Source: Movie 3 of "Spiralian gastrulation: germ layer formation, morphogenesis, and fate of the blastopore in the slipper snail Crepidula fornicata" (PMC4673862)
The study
The authors use lineage tracing and live imaging of Crepidula fornicata embryos to follow the cells around the blastopore (the site where endoderm and mesoderm are internalised) and learn which tissues they form.

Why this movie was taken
It is part of the basic description of gastrulation in otherwise unmanipulated embryos. The fertilised egg was injected with mRNA for UTPH-GFP (GFP fused to the actin-binding domain of utrophin), so green reports F-actin and helps show cell outlines; the paper notes that this signal can be brighter in the 4d lineage. One live embryo is shown in a single panel, in ventral (vegetal) view, at the stage the authors call later epiboly. Orientation within the frame is not stated for this movie. Time-lapses in the study were generally taken every 5-10 min over 4-48 h; the exact interval, microscope and scale for this file are not given, and no clock or scale bar is visible in the frames supplied.

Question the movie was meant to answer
How do the ventral surface, the blastopore region and the cells around it, and the overall shape of the embryo behave during later epiboly?

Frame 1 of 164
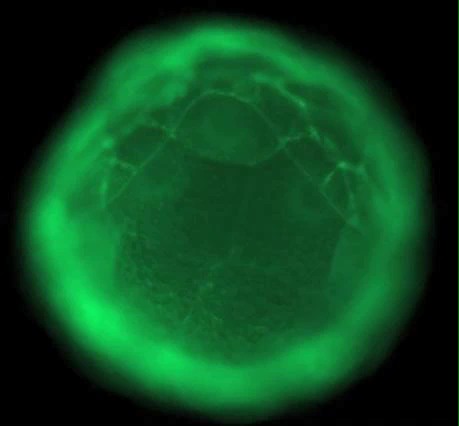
This embryo is in epiboly: a sheet of small animal-derived micromeres is spreading over large, yolk-filled vegetal cells. In *Crepidula*, as in other spiralians, the first three micromere quartets supply the ectoderm, with some third-quartet and, in this species, second-quartet cells contributing ectomesoderm. The 4d lineage gives mainly mesoderm plus some endoderm, and the macromeres with 4a-4c form endoderm. The advancing sheet's edge becomes the lip of the blastopore, which narrows as the yolky cells are enclosed. The movie asks how that edge, its neighbouring cells and the embryo's shape change together.

Enclosure is still far from complete here. Dim, yolky cells fill the centre of the ventral face, ringed by the UTPH-GFP-bright micromere sheet; the rim's glow is partly thickness and defocus as the embryo curves away. Along one arc of the edge, F-actin outlines small polygonal cells, brightest at their junctions, flanking a much larger lens-shaped cell that borders the exposed yolk. Its identity cannot be read from the label alone, though the size difference suggests a distinct lineage. Fine, fibrous signal on the yolky surface opposite is probably cortical actin. The edge is uneven around the embryo, so closure may not be symmetric, but a single frame shows no movement.

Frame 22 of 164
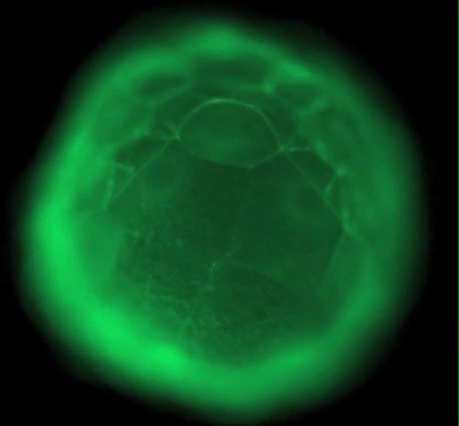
The micromere sheet is rearranging its cells more than it is advancing. Its edge still flanks the lens-shaped cell along almost the same two straight borders, so little yolky surface has been covered. Behind that edge, the small cells change shape and neighbours. Those on one flank become narrower, and further cells are now outlined behind the large cell, probably because the sheet is moving over the embryo's curve, although a focus shift could add to this.

The lens-shaped cell narrows slightly as its border with the micromeres moves inward. That border also becomes a smoother curve, no more arched than before, and richer in UTPH-GFP. This suggests F-actin building up and the micromeres starting to creep over the cell, though sharper focus could also brighten it.

The yolky field now reads as several large cells: faint borders converge near its centre, one running to the point on the large cell's inner edge. Pale rounded areas near both flanks are probably nuclei of these vegetal cells, which may be macromeres or fourth-quartet cells. They stay in place, so there is no visible internalisation yet.

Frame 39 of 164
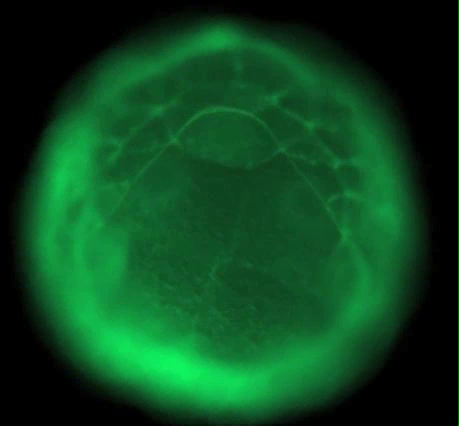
The micromere sheet is now creeping over the lens-shaped cell. That cell's outer border moves inward while its inner border and two corners hold nearly still, so its exposed surface narrows. The UTPH-GFP arch has thickened and runs more smoothly into the straight edges on either side, nearing one continuous F-actin line. This strengthens the idea of shared tension along the edge, perhaps a multicellular actin cable as in other closing epithelia, though the label cannot show whether myosin pulls on it.

Behind the arch, a wide micromere acquires a short, bright radial border that persists and lengthens, most likely a new junction after division. More small cells come into view along both flanks, so division and movement over the embryo's curve probably both supply the sheet. A pale cell beside the yolk on each flank stands out more clearly but barely advances.

The junction among the vegetal cells shifts little, and most of their surface stays exposed. The clearest advance is therefore on the lens-cell side.

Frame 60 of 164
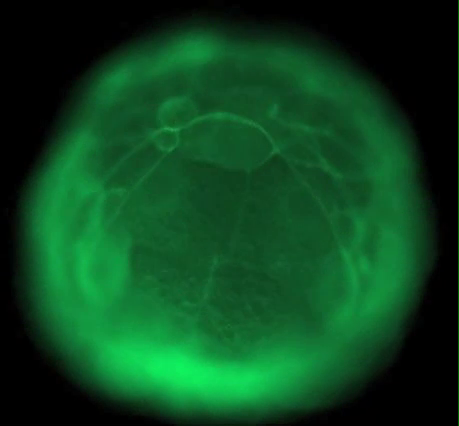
Micromeres are dividing at the edge of the sheet while it keeps spreading. Beside one corner of the lens-shaped cell, an elongated micromere gains a bright UTPH-GFP cortex, rounds up and becomes two cells: a small one at the yolk border and a larger one behind it. This is the typical course of mitosis, where a stiffened actin cortex rounds the cell before cleavage. The spindle probably lay across the edge and off-centre, putting the small daughter at the lip, though part of the size difference may come from viewing angle. A cell on the opposite flank also rounds up briefly, probably to divide.

The arch creeps a little further over the lens-shaped cell until about frame 50 and then stops, though its F-actin stays bright. The opposite flank's edge bows slightly, while the edge beside the divided cell barely moves, so division there has not yet produced local advance. Among the vegetal cells, one border near the centre becomes longer and clearer, suggesting their contacts are shifting, or simply coming into focus.

The radial border behind the arch fades, but neighbouring borders in that row fade with it. Defocus or loss of actin from a maturing junction is therefore likelier than the two cells rejoining, and division remains the best reading.

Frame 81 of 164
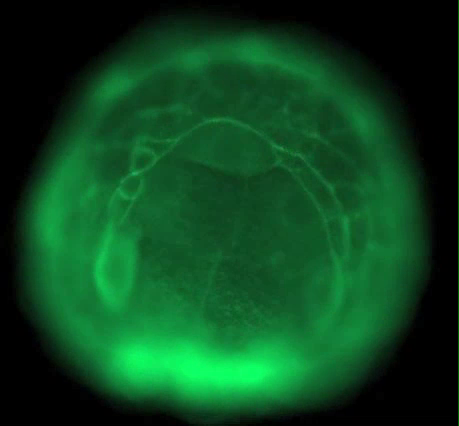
The sheet now advances along both flanks as its edge cells keep dividing. At the lens-shaped cell's other corner, a micromere rounds up and splits into a small daughter facing the yolk and a larger one behind, with a bright UTPH-GFP junction between them; both then flatten. This mirrors the earlier division, so a spindle set across the edge is probably a bilateral, lineage-controlled pattern. Further along the first flank, an elongated cell later becomes a rounded pair, most likely another division.

These small daughters join a narrow row of cells bordering the yolk. The bright arch continues behind that row, which corrects my earlier picture of one F-actin line at the free edge: any cable on the flanks would lie one cell back.

Both flank edges shift inward, and a bright cell on one flank moves with them, narrower and more sharply outlined. The lens-shaped cell hardly narrows, so advance has moved to the sides. The vegetal cells remain exposed.

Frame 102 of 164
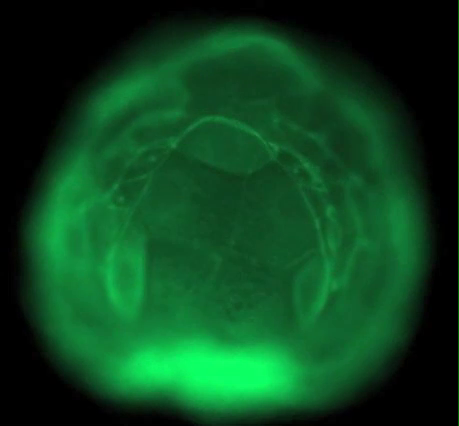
The blastopore is narrowing from its two flanks. Paired spindle-shaped cells bordering the yolk, on the side away from the lens-shaped cell, shift toward each other, and the micromere edge moves with at least one of them. The cell on the second flank gains a clear outline, richest in UTPH-GFP on its micromere side, so the bright cell noted earlier belongs to a bilateral pair. With the lens cell at a third position and a very bright area opposite it, these could be 4a, 4c, 4b and the 4d lineage, but only lineage tracing could show that. The bright area's inner edge also moves in, shortening the opening by about a twentieth.

Flank micromeres round up, several probably dividing, then flatten and narrow into rows with bright F-actin spots. The spots may mark tightened junctions. The lens cell barely narrows, while broad, dim ectoderm behind its arch widens. The embryo is slightly narrower at that end, but its overall length and breadth hardly change, so tilt could explain the taper and there is no clear sign that convergence is reshaping the whole embryo. The vegetal cells' borders now form a rough cross as the fibrous surface signal fades, perhaps partly from refocusing; these cells remain exposed.

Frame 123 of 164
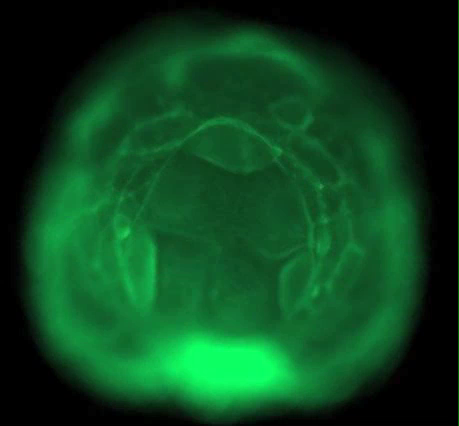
The two flanks keep closing the blastopore. The paired spindle-shaped cells move closer, reducing the yolky surface between them by about a sixth, while the lens-shaped cell barely moves apart from slight covering at one corner. On the second flank, a micromere row studded with UTPH-GFP spots now follows the spindle cell's outer side toward its far tip, so the sheet seems to advance with these cells and may be starting to overlap them.

At the other spindle cell's near tip, a micromere rounds up, then a small, actin-rich body appears there, probably a small daughter. Behind the arch, one cell rounds early on the first flank and another much later on the second, suggesting mirrored but staggered mitoses. Other flank cells lie stretched along the lip, consistent with intercalation or tension.

The very bright area opposite narrows, mostly from one side. If it is the 4d lineage, its cells may be gathering or sinking inward, though tilt could contribute. The lens-side end broadens again, so its earlier slight taper was temporary.

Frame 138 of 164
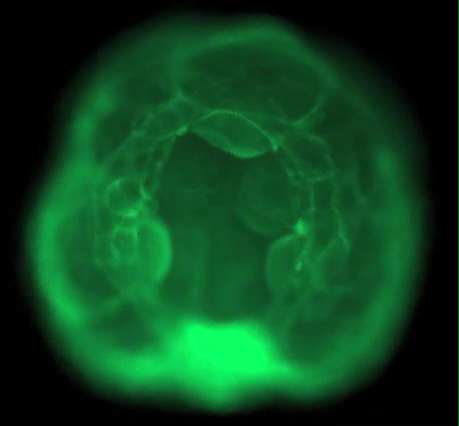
The blastopore is closing faster from its flanks: the gap between the paired spindle-shaped cells shrinks by nearly a quarter, mostly late in the interval. The first-flank cell shortens and bulges over the yolk, so it is changing shape as well as being carried inward; it may be rounding for mitosis or being squeezed by its neighbours. Small micromeres, including a newly rounded one with an F-actin-rich cortex, now crowd its tip and outer surface, strengthening the idea that the sheet overlaps it. At the matching tip on the second flank, a micromere enlarges, then a compact UTPH-GFP-rich body appears, suggesting a mirrored but delayed division.

The presumed 4d region edges toward the blastopore as the embryo's outline indents, though a late tilt or refocus probably contributes. The lens cell becomes sharply outlined while the thick F-actin arch thins, weakening my case for a sustained tension cable. The vegetal cells darken and one transverse border disappears; they may be sinking, but depth cannot be measured here.

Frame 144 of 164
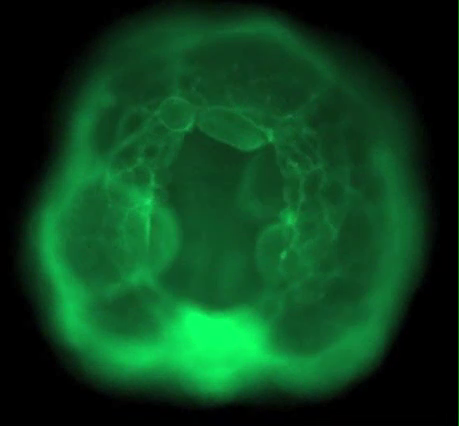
The blastopore keeps closing rapidly from its flanks: the gap between the paired spindle-shaped cells shrinks by about another fifth. A sharp F-actin line lengthens along the first-flank cell and travels inward with its bulge, probably a sheet margin or fold lying over that cell. On the second flank, the advancing lip covers part of a pale vegetal cell, while more small micromeres become outlined behind it.

Outside the first flank, a very large cell takes on a round outline, and the embryo's margin notches at either end of it. It is probably rounding up for mitosis, and would then push the spindle cell over the yolk, so part of this fast narrowing may be pushing rather than spreading of the sheet.

The lens-shaped cell now shortens as its corners converge, so the lip narrows there too. At its first-flank corner a micromere steadily rounds up within an F-actin-rich cortex, probably entering mitosis, and may crowd the lens tip. The rounded cell near the first-flank spindle cell is lost early among small, actin-bright outlines, consistent with division, though no cleavage is resolved.

The presumed 4d region edges closer to the opposite lip, but the embryo's margin shifts with it, so bending or tilt could explain much of this. The central vegetal cells remain exposed.

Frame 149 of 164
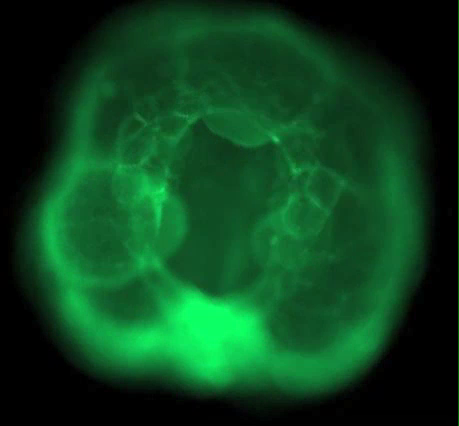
Micromeres around the lip are dividing while the blastopore closes along both axes. The rounded cell at the lens cell's first-flank corner gives way to two smaller outlines, one at the lip and one behind, which then become angular. This supports the mitosis I inferred and repeats the earlier edge-crossing divisions. On the second flank, a broad cell behind the lip comes to hold two compartments with a bright F-actin junction between them, probably another division, though refocusing may have helped reveal it.

The large cell outside the first flank is now fully rounded, spanning about a quarter of the embryo's diameter between two notches in the margin. Small micromere outlines lie over its inner side, so it is probably a yolky cell under the thin sheet, although a broad ectodermal cell is possible. The paired spindle cells close their gap by only about a tenth, mostly through the first-flank cell's bulge, which lies directly against this rounded cell.

The lens cell's outer side flattens and blurs, suggesting renewed covering by micromeres. The presumed 4d region approaches it, shortening the opening slightly, but the embryo's margin moves too, so bending or tilt remains likely.

The pale vegetal cell beside the second flank fades without the adjacent lip advancing over it. It may be sinking, but defocus would look the same.

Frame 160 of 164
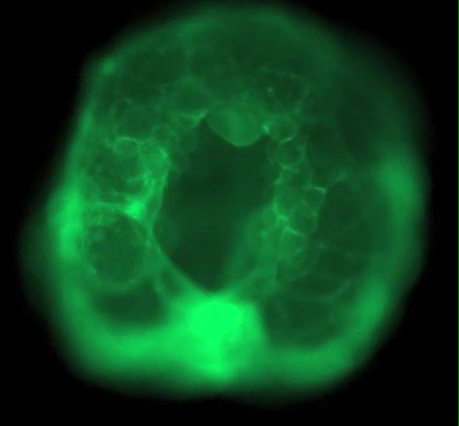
The large rounded cell outside the first flank divides. Its surface notches, a UTPH-GFP-rich furrow crosses it within about two frames, and two large daughters of broadly similar size lie side by side, one toward the lens cell and one toward the presumed 4d region. If it is a yolky cell under the sheet, it may be a macromere; in *Crepidula*, macromeres are known to have divided by organogenesis (PMC5603038). The embryo's margin is drawn in around the cleavage plane.

In the same few frames the first-flank spindle cell's bulge collapses. Its exposed edge retreats by nearly a tenth of the embryo's diameter, leaving a faint disc beyond a smooth, F-actin-rich lip that runs to the presumed 4d region. The timing suggests that the rounded neighbour had been pushing this cell over the yolk and released it on cleaving. Sinking beneath the lip is also possible. The bulge was therefore a poor measure of closure: the lip itself hardly advances here, and yolk beneath is exposed again.

Second-flank micromeres keep dividing: a rounded cell at the lens cell's corner becomes two small cells along the lip, and another farther along probably does the same, adding to a beaded row. The lens cell's corners converge and it becomes shorter and rounder, suggesting lateral squeezing or rounding for mitosis.

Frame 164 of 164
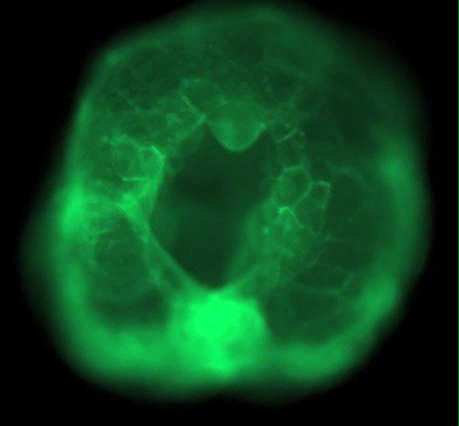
The micromere sheet is still remodelling around a blastopore that stays open as the movie ends. The flank lips barely move. The opening shortens only slightly, mostly because the lens-shaped cell's free surface bulges over the yolk as its corners draw together, consistent with lateral squeezing or rounding for mitosis.

Outside the first flank, the two daughters of the large cell remain separated by a band rich in UTPH-GFP. Fine fringes spread from that band and along the outer side of the daughter nearer the presumed 4d region, whose far outline fades. The daughters are probably flattening after cleavage while the thin overlying micromeres fold or spread across the cleft, although defocus may contribute to the fading.

Beside the lens cell's first-flank corner, a straight F-actin-rich junction sharpens and lengthens next to a rounded micromere, probably from division or junction rearrangement. On the second flank, the small rounded cells become angular and less beaded, consistent with post-mitotic flattening and repacking. The first-flank spindle cell does not re-emerge, which fits internalisation without proving it.

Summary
Epiboly encloses the yolky vegetal cells as the micromere sheet divides, rearranges and spreads over them. With no clock, I give times as frame numbers; at the study's usual 5-10 min interval, the movie would span very roughly 14-27 h.

In frames 1-50 the sheet creeps over the lens-shaped cell beneath a bright UTPH-GFP arch, then stops there; the flanks hardly move. From frame 60, edge micromeres round up and divide, several placing a small daughter at the lip. From about frame 65 the flanks lead and the bright, presumed 4d edge also moves in. Paired spindle-shaped cells approach each other, fastest around frames 130-144. Meanwhile a very large cell outside the first flank rounds up (about 139-149) and cleaves into two large daughters (154-157). The neighbouring spindle cell's bulge collapses in the same few frames, and its partner is no longer clearly outlined at the end. Flank advance then almost stops, while the lens cell's free surface shortens and bulges. The blastopore is narrower but still open at frame 164. Division supplies cells to the sheet, but the force that moves it remains unknown.

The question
The movie answers partly. The ventral surface changes from a broad yolky field (frame 1) to a smaller opening framed by many small micromeres (frames 144-164). The opening loses roughly half its width and about a third of its length, so closure is uneven around the lip. It advances first by the lens cell (to frame 50), then on the flanks (65-152) and from the presumed 4d side. The bright 4d-like region compacts and comes to form the lip opposite the lens cell (102-164). The embryo keeps nearly the same length and breadth, but its outline becomes notched and lobed (134-156), partly where the large cell rounds; tilt may add to this. Cell identities, internalisation depth, rates and final closure remain unresolved.

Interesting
1. Lip micromeres divide across the edge, giving small lip daughters on both flanks at different times (frames 60, 70, 149). This could be a lineage-controlled way of building the lip. I am fairly sure of the divisions, less of unequal volumes. Label membranes and chromatin, image in 3D, then block division locally to see whether closure slows.

2. The F-actin arch stays bright long after it stops advancing over the lens cell near frame 50, while closure continues elsewhere. It may pull early and merely hold its position later. Confidence is low, because focus changes its width. Cut it with a laser early and late, measure recoil, and image active myosin.

3. The first-flank spindle cell bulges over the yolk while the large cell outside it rounds (138-152), and the bulge collapses as that cell cleaves (153-156). Mitotic rounding of one big cell may therefore push the blastopore's wall in, so some apparent closure is temporary. I am confident of the division and its timing, moderately of the push, and unsure whether the spindle cell is then internalised. Label nuclei and both cells, follow their depth by light-sheet imaging, and block the large cell's mitosis.

